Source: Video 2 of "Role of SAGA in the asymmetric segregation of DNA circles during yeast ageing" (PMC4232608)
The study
The authors ask how Saccharomyces cerevisiae cells handle non-chromosomal DNA circles at division, and how the circles relate to nuclear organization and ageing. For the ageing part they follow cells of known age, counted in budding events, and measure GFP-tagged nuclear pore proteins in them.

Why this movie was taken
It illustrates the imaging platform. The microfluidic chip is designed to hold mother cells, which are larger than their daughters, under micropads in a constant flow of synthetic complete medium (1 µl/min). This is a single-panel, greyscale transmitted-light movie with no fluorescence, so nuclear pores are not shown. The strain is not stated for this video. One picture was taken every 20 min for 67 h (201 frames; no clock printed). The rectangular outline is not labelled; it is presumably the micropad. The bar's length is not given for this video; the paper's Figure 1 legend says scale bars are always 2 µm.

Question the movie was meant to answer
Can a single yeast cell be followed in the device over a long period, and what do it and the cells it produces do over that time?

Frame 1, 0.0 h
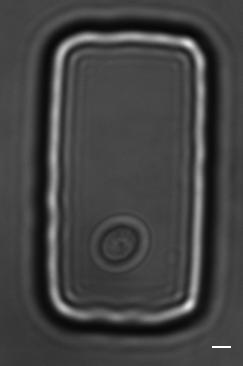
A single budding yeast cell sits alone beneath the micropad and shows no bud, so it is probably in G1, before Start, although a tiny bud above or below the cell would be hidden. Its smooth, slightly oval outline is about 4–5 µm long if the bar is 2 µm, a size typical of a young cell, but its age cannot be read from one frame. Contrast here comes from refraction by the wall and cytoplasm; the faint internal texture could be vacuole or granules, and neither the nucleus nor its pores can be identified.

In rich conditions, budding yeast divides roughly every 1.5–2 h. The cell commits at Start, polarizes actin and secretion toward one cortical site, and builds a bud there while the mother's own wall expands little. The nucleus then divides through the bud neck, and septation releases a smaller daughter. The mother enlarges gradually over successive cycles, and in other work mothers typically produce some 20–30 daughters before dying, retaining DNA circles and other ageing factors while daughters are born rejuvenated.

The pad should grip the larger mother while flowing medium feeds her and carries smaller daughters away. The experiment tests whether she can be held, and her buds counted, for 67 h.

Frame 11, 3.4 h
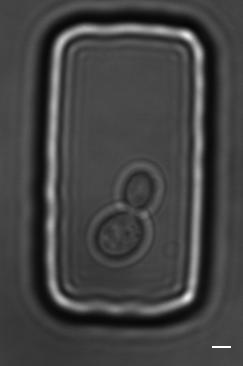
The cell spends about two hours growing as a whole, then passes Start and redirects growth into a single bud. Its mean width rises steadily from about 3.8 to 4.6 µm by 2.0 h with no bud, which nearly doubles its volume if it is taken as a sphere and supports the earlier G1 reading. Such long growth would suit a newborn daughter that must reach a critical size before Cln–CDK activity inactivates Whi5, but recovery from loading could also contribute.

By 2.3 h a small bud breaks the outline at one shoulder, and within about an hour it grows to roughly 3 by 4 µm while the mother's width stays at 4.6 µm. Cdc42 probably marks the site, and actin cables deliver secretory vesicles there, so new wall is built almost only in the bud. Its length along the mother–bud axis fits tip-directed growth followed by broader expansion.

The pair remains joined at a narrow neck. Mitosis may be near or under way, but neither nuclear division nor cytokinesis can be seen here. The mother has stayed in place, and this is her first bud in the movie.

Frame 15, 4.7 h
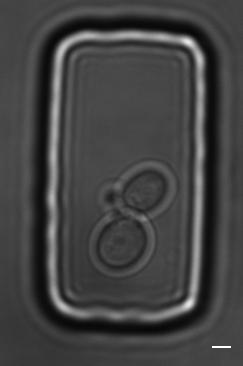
The mother and her first daughter have very probably completed their division, and budding has already restarted at the junction between them. From 3.4 to 4.4 h the first bud kept enlarging, to nearly 5 by 3.5 µm, while the mother changed little. Between 4.4 and 4.7 h the daughter swings aside on the mother, and a small new bud appears in the cleft between them. The swing suggests that cytokinesis is complete and chitinase is loosening the septum, though neither is visible directly.

The distinct new bud lies nearest the daughter's end, and a fainter nub sits on the mother's shoulder beside it, so both cells may be budding. That would be unusual, because a newborn normally needs a longer G1. If the nub is hers, the mother's bud-to-bud interval is about 2.3 h. Budding beside the previous site would fit the axial pattern of haploids, in which Bud3/Bud4 and Axl1/Axl2 mark the old division site, but one event does not establish ploidy. The growing bud may itself be pushing the daughter away, and flow may help; the daughter has not yet been washed out.

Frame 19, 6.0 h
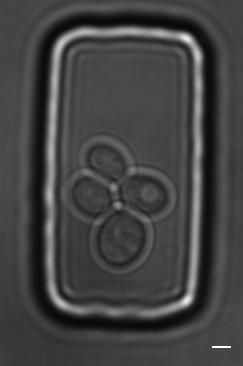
Mother and first daughter are now both running a budding cycle, almost in step. By 5.0 h two small buds of equal size sit in the cleft, one against each cell, and by 6.0 h each is roughly 4 µm long while the mother's outline scarcely changes, again showing growth channelled into buds. The daughter has therefore budded at most about 20 min from her mother.

The daughter had little post-division G1, probably because she separated already large enough to pass Start quickly.

Both buds seem to arise beside the shared division site. This strengthens the axial, haploid-type reading, since diploid daughters usually bud first at the pole opposite their birth scar. The growing buds probably wedge the older cells apart and turn the daughter. A round refractile body in the daughter may be a vacuole. All four remain under the pad; neither nuclear division nor a second cytokinesis is resolved.

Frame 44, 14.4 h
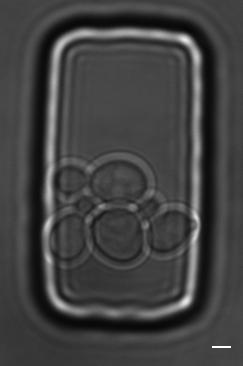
The founder mother keeps dividing about every two hours, while the flow removes nearly all her early family, her first daughter included. She can be followed from picture to picture in the same place. New buds appear in the cleft above her at 6.7, 8.7, 10.7 and 12.7 h and again by 14.4 h. Most are probably hers, because when a possible alternative parent washes out, as at 9.4, 13.4 h, the bud stays against her, and at other times the neighbours already bear buds of their own.

The bud of 8.7 h stays, enlarges and becomes the large upper cell, so that cell is very probably her daughter; it makes its own first visible bud at 11.7 h, fitting a longer first G1. The first daughter, at the pad edge and bearing a companion, is swept out between 11.7 and 12.1 h, so size alone does not ensure retention.

The mother widens only slightly, from about 5.0 to 5.3 µm, consistent with slow wall expansion between buds. Crowded neighbours flatten against one another. At 7.4 h the first daughter had budded away from the shared cleft, weakening my axial reading, although she had turned beforehand. No slowing typical of old age is evident.

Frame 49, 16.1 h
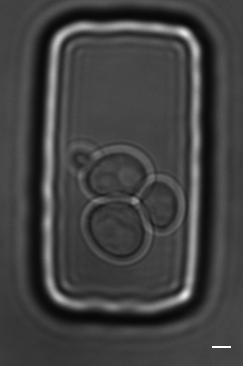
The two large cells keep dividing while flow clears most of their progeny, and the pad still holds both. The lower cell, probably the original mother, loses both flanking cells by 14.7 h; the upper cell loses its smaller left-hand neighbour, probably a daughter, between 15.7 and 16.1 h.

The upper cell then shows a new bud near where that neighbour sat. It was not visible 20 min earlier, so Start has been passed and secretion refocused there. Meanwhile the right-hand cleft bud, exposed once the cell beside it left, grows to nearly 5 µm long. Because yeast normally makes one bud at a time, the upper cell's new bud suggests that this one belongs to the lower mother, unless it has already separated from the upper cell.

A round body, probably her vacuole, is distinct in the lower cell at 15.1 h and then gives way to fold-like contours. Vacuolar remodelling could explain this, but so could a focus shift. No slowing is evident.

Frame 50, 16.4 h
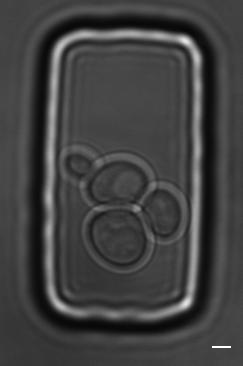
The upper cell continues to channel its growth into the new bud, which lengthens from roughly 1.5–2 to nearly 3 µm in 20 min while the parent's own outline barely changes. This steady enlargement at one fixed place on her shoulder strengthens the reading that it is a true bud rather than a drifting cell. Secretory vesicles are probably still being delivered along actin cables into the bud, with the cell in S phase or approaching mitosis, though neither stage can be seen.

The right-hand cell grows only slightly, as a large bud nearing division might. The lower cell, probably the original mother, shows no other bud, which fits this one still being hers but does not prove it: a recently separated daughter beside an unbudded mother would look much the same. Her internal folds have shifted again, so vacuolar movement or focus remains possible.

No cell is lost, and all keep their places relative to the pad; the shared downward shift is stage drift.

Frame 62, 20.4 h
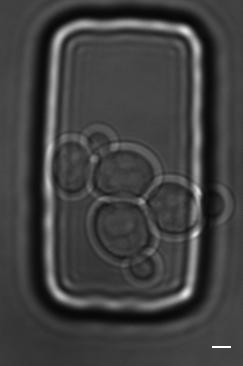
All three retained cells now run budding cycles, with no sign of age-related slowing. The lower cell, probably the original mother, has a tiny bud at 17.1 h that fills the cleft by 17.8 h and is gone by 18.4 h. She has replaced it by 19.1 h, and by 20.4 h that progeny cell has gone too and a fresh bud is present. Her budding interval is thus about 1.3–2 h, implying prompt passage through Start after each division. The upper cell loses one daughter by 18.4 h and buds again; by 20.4 h that newer daughter has swung aside and another bud sits beside her, probably after septum digestion.

The lower cell's new bud at 17.1 h suggests the right-hand cell had already separated. It broadens from about 3.5 to 5 µm, fitting daughter G1 growth, then buds past the pad edge around 18.4 h; by 20.4 h a smaller, repositioned bud suggests a second cycle. Its first bud faces away from the others, further weakening my axial reading. Flow probably removes the released progeny.

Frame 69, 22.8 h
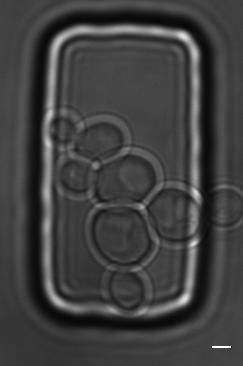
The lower mother completes another cycle and re-enters the next almost at once. Her bud enlarges until 20.8 h, then by 21.1 h swings against the right-hand cell and flattens there, probably as chitinase loosens the septum. A tiny new bud appears beside that old site by 21.4 h, about 1.3 h after the last one emerged, so her post-division G1 is short. The daughter is gone by 22.1 h, while the new bud grows quickly at first and then more slowly.

The upper cell's older daughter is lost by 21.1 h. Its next daughter turns onto the parent's upper surface by 22.1 h and already bears its own bud. One bud per cell makes the other new bud, in the cleft, probably the upper cell's. The daughter's bud lies away from that contact, more like bipolar than axial budding, although its rotation obscures the birth pole.

The right-hand cell also completes a cycle: its full-sized companion of 21.4 h is replaced by a small one at 21.8 h, which then grows outside the pad. No age-related slowing is evident.

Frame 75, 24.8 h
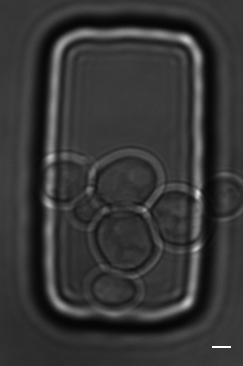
All three retained cells release progeny and pass Start again, still without clear age-related slowing. The lower mother, probably the original cell, puts out a tiny bud beside her attached-looking daughter at 23.4 h, about 2 h after the last emergence. That daughter is gone by 23.8 h, probably carried off by flow after septum digestion. The new bud enlarges rapidly, and by 24.8 h its long axis lies along the mother's surface. This turn suggests that it too has separated, though cytokinesis is not resolved.

The right-hand cell loses its outside companion by 23.8 h and by 24.1 h has a new bud in much the same place. The daughter above the upper cell pushes its own bud beyond the pad, and by 24.8 h one of the cells on that flank remains, probably the former cleft bud, now larger and shifted. A small bud then fills the cleft; it is probably the upper cell's, but either neighbour could own it.

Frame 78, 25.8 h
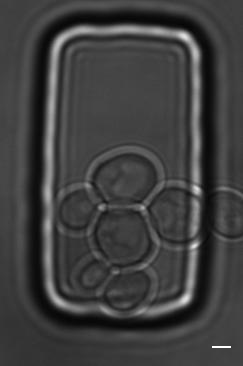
The lower mother, probably the original cell, has begun another cycle. A tiny bud appears at 25.1 h beside her latest daughter and reaches about 2.5–3 µm long by 25.8 h, while her own outline barely changes. It seems rooted on her, although the adjacent daughter cannot be wholly excluded. If it is hers, about 1.7 h separates it from her 23.4 h bud, so there is still no sign of age-related slowing, and the daughter that turned by 24.8 h had very probably completed cytokinesis. The site beside that daughter looks axial here.

The cell flanking the upper mother apparently puts out its own bud at 25.1 h; both vanish together between 25.5 and 25.8 h, probably carried off by flow. The cleft bud stays and keeps enlarging to about 4 µm. With both the flank cell and the lower mother apparently bearing other buds, the cleft bud is very probably the upper cell's.

The right-hand cell's outside companion swings along its flank, perhaps loosening after septation.

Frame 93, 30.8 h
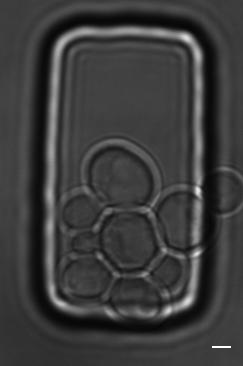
The lower mother, probably the original cell, and her neighbours keep cycling without evident age-related slowing. Her elongated daughter of 25.1 h is gone by 27.8 h, with a smaller cell in its place. In the cleft between her and the daughter below, a faint bud at 26.8 h grows to cell size by 28.1 h and is gone by 29.1 h, when a tiny new bud sits there. That bud is cell-sized by 30.2 h and replaced by a small one at 30.5 h. Successive emergences 2.3 and about 1.3 h apart imply prompt Start, but either bordering cell could own the buds, so they cannot be counted for the mother.

The lower daughter enlarges from about 4.5 to 5.5 µm across and is still present at 30.8 h, but it lies across the pad's edge, so its hold is probably only partial. Crowding flattens the mother's walls into a hexagon, a contact effect rather than patterned growth.

The upper cell's left flank also turns over: progeny fill it by 30.2 h, and several vanish by 30.8 h, probably into the flow. The right-hand cell likewise sheds companions.

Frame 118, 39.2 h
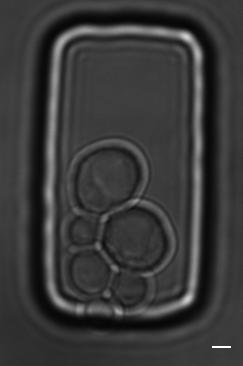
Two long-retained cells, the lower mother and the upper cell, keep their places while every neighbour is lost or replaced. The cell below the mother is expelled over the pad's edge by 31.2 h. The right-hand cell, also lying across the edge and still bearing companions, is gone by 35.2 h, and the last cell at the lower edge by 35.5 h. Flow probably pulls out cells whose grip is only partial.

The mother's hexagonal outline then rounds out on her free side and stays flat only against remaining cells. Turgor presumably restores the curve, supporting crowding as the cause. Her mean width rises only from about 5.9 to 6.3–6.5 µm, consistent with wall added slowly over successive cycles.

Her budding becomes easier to read. A bud between her and the lower-left cell at 36.9 h stays with her when that cell leaves, so it is probably hers; it becomes the new lower-left cell. At 38.5 h two tiny buds appear side by side, one against each of these cells, and by 39.2 h the one against her fills the space beneath her. Her interval is thus about 1.7 h, so the sparse cluster around 35.5–37.9 h reflects washout rather than slower division.

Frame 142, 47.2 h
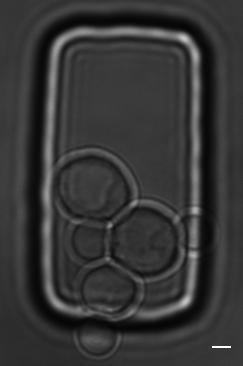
The lower mother, probably the original cell, is still dividing, first quickly, then after a gap, then quickly again. The cell beneath her is lost by 40.5 h, when a tiny bud appears there; it is probably hers, because the lower-left cell makes a separate bud over the pad's edge. It reaches about 4 µm and is lost by 42.2 h. No further bud of hers is visible until 43.9 h, when one appears on her right flank, where she is the only neighbour. It is gone by 44.9 h, a second emerges at 45.2 h, and a third at 46.6 h, just before the second leaves.

Her intervals are therefore about 2.0, 3.3, 1.3 and 1.3 h. A bud hidden above or below her, or a single long G1, could explain the gap; the quick return argues against lasting age-related slowing. Her budding apparently moves to the free side, as in bipolar budding, unless she rotated.

The lower-left cell stays and grows wider, apparently becoming a third gripped cell, and it too sheds and replaces buds outside the pad. A tiny bud in the left cleft at 41.9 h shows continued budding there, but its parent is uncertain. The mother and upper cell enlarge slightly, consistent with slow wall addition.

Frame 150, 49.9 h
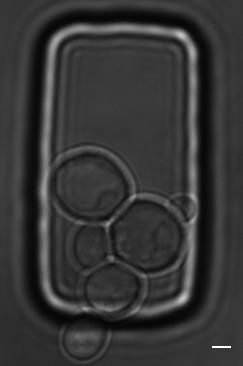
All three retained cells are still cycling, but the lower mother, probably the original cell, has paused longer between buds. Her right-flank daughter is lost by 48.2 h, probably into the flow, and no replacement is visible until 49.9 h, when a bud about 2.5–3 µm long appears near the old contact. Because the previous bud emerged at 46.6 h, the interval is about 3.3 h, against 1.3 h for the two before it. Her slight enlargement while apparently unbudded for at least 1.3 h fits a longer G1, but one interval, with a bud possibly hidden above or below her, does not establish age-related slowing.

In the left cleft, a tiny bud at 48.9 h wedges the older cell outward; that cell is gone by 49.2 h and the bud fills its place. The lower-left cell also replaces its outside companion, with a small new bud at 48.2 h reaching nearly 5 µm by 49.6 h. As both neighbours apparently bear other buds around this time, the cleft bud is probably the upper cell's.

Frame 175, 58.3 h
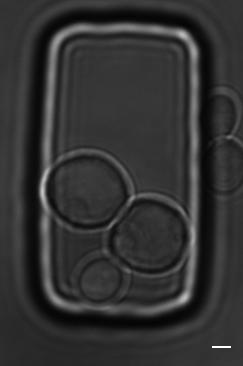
Both large cells keep producing progeny before the cluster clears. The lower mother resumes short cycles: her right-shoulder bud of 49.9 h is lost by 50.9 h, and another emerges there at 51.3 h, about 1.3 h after the last, elongates past the pad and is lost by 53.3 h. The preceding long pause was therefore not the start of steady slowing. Further buds arise at her lower left at 53.3 and 54.6 h, but neighbours could own them.

In the left cleft, progeny fill the space by 52.6 h; by 55.3 h a smaller bud has replaced them, is cell-sized at 56.9 h and gone by 57.6 h. The upper cell is its likely parent, and she makes another bud at the pad's left edge by 57.0 h. The lower-left cell is gone by 51.6 h, so it was not lastingly gripped.

At 57.3 h the cells below the mother leave and a tiny bud appears at her lower left. It stays with her when the left-cleft cell washes out, so it is most likely hers, and it grows to about 4 µm by 57.9 h. It is the only small cell touching her at 58.3 h; whether it is still attached is unclear. The mother, now about 7.4 µm wide, still has an even interior.

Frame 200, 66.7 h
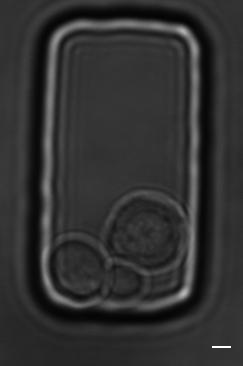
The lower mother, the founder, has probably died while her youngest neighbour buds on. Her interior is still even at 58.6 h. At 59.0–59.3 h a smooth round body about 6 µm across, perhaps a hugely swollen vacuole or a shrunken protoplast, stands apart from a dark rim beneath her wall. By 59.6 h it has given way to coarse granules around a small dark body, which fades by about 64 h. Membrane failure with vacuolar collapse could explain this; ordinary vacuolar remodelling or focus fits less well, since she never recovers or shows a bud clearly her own. Her wall still holds her under the pad. Death after some 59 h fits replicative ageing, but without an exact division count or viability dye its cause is unproven.

The upper cell buds at her left flank by 59.0 h and on top by 61.0 h, then is lost with that bud between 62.3 and 62.6 h, so she washed out while still cycling.

The small cell beside the mother, most likely her bud of 57.3 h, starts its own visible bud at about 59.3 h. New buds follow beside it at 60.6, 62.0, 64.7 and 66.0 h, each gone before the next. As they grow normally against a degraded mother, this living cell is their likeliest parent.

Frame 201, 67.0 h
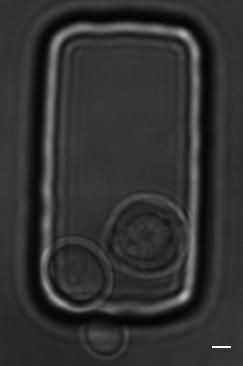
The living lower-left cell has probably just shed, or is shedding, a daughter, while the mother remains inert. The small cell of about 4 µm wedged between them leaves the cleft within 20 min, and a rounded cell of similar or slightly larger size appears just past the pad edge. This is most simply the same cell, freed by septum digestion and pushed out by flow. It could instead still be tethered to its parent, with the junction hidden by the pad border, or be an unrelated passing cell. The lower-left cell, now about 6 µm long, stays put and shows no new bud yet.

The mother's lower side, dented at that contact, is now smoothly round. Wall elasticity could do this even without turgor, so the rounding does not argue against her death. Her coarse interior has not recovered and no bud shows, supporting the earlier reading.

The pad thus held the founder, traceable from picture to picture, for 67 h through many nearby budding cycles to probable death, although crowding prevents an exact daughter count.

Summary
A yeast mother divides by directing wall growth into buds. She enlarges slowly herself, so a pad can grip her while flow removes smaller progeny. The single founder probably began in G1, nearly doubled in volume, budded by 2.3 h and very probably divided by 4.7 h, when she and her first daughter began budding almost together. She then stayed in one place among turning-over progeny. Her likely buds emerged about every 2 h at first and every 1.3–2 h around 17–25 h, implying prompt passage through Start. Neighbours flattened her walls, which rounded again once they left. Retention was selective but imperfect: the first daughter was swept out by 12.1 h, a later right-hand cell by 35.2 h, and the large upper cell, very probably her daughter of 8.7 h, by 62.6 h while still budding. The founder's mean width rose from about 3.8 to 7.4 µm, taking the bar as 2 µm. From 59.0 h her interior changed abruptly and turned coarse; she never recovered and probably died. Her neighbour, probably her last daughter, kept budding.

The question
Answered for following a cell, partly for counting. The device kept the founder under the pad through 67.0 h, and she can be traced between successive pictures throughout. She budded repeatedly, then probably died; her progeny either left, presumably in the flow, or stayed and budded themselves. Two limits remain. Bud ownership is often ambiguous in crowded clefts, especially from about 27 to 36 h, and 20-min sampling can miss separations, so her exact age in divisions cannot be given. Retention is also imperfect, as the loss of other large cells shows. Pores, DNA circles and the cause of death are not addressed.

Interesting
1. *An abrupt end without steady slowing.* In other work, budding intervals and their variability rise over the last five or six buds [PMC3493551]. Here the founder had gaps of about 3.3 h before 43.9 and 49.9 h, yet returned to 1.3 h after each. Her last likely bud emerged at 57.3 h, under 2 h before her interior changed, and that cell then appeared to bud repeatedly, often about 1.3 h apart. This would fit rejuvenation of a very old mother's daughter, but parentage is probable, not proven. Propidium iodide, a vacuole marker and a bud-neck marker at finer intervals would test this.

2. *An almost symmetric first division.* The first daughter budded within about 20 min of her mother, whereas daughters usually need a longer G1. She may have been born near critical size. The timing is fairly secure, the cause is not. Measuring birth size and Whi5 nuclear exit, with a septin marker to time cytokinesis, would test it.

3. *Changing bud sites.* Early buds arose beside the shared division site, but later ones appeared elsewhere, including the mother's free side from 43.9 h. This could reflect a bipolar pattern, ageing or simple rotation; confidence is low. Calcofluor-stained bud scars, a known ploidy and labelled Bud3 or Bud8 would separate these.

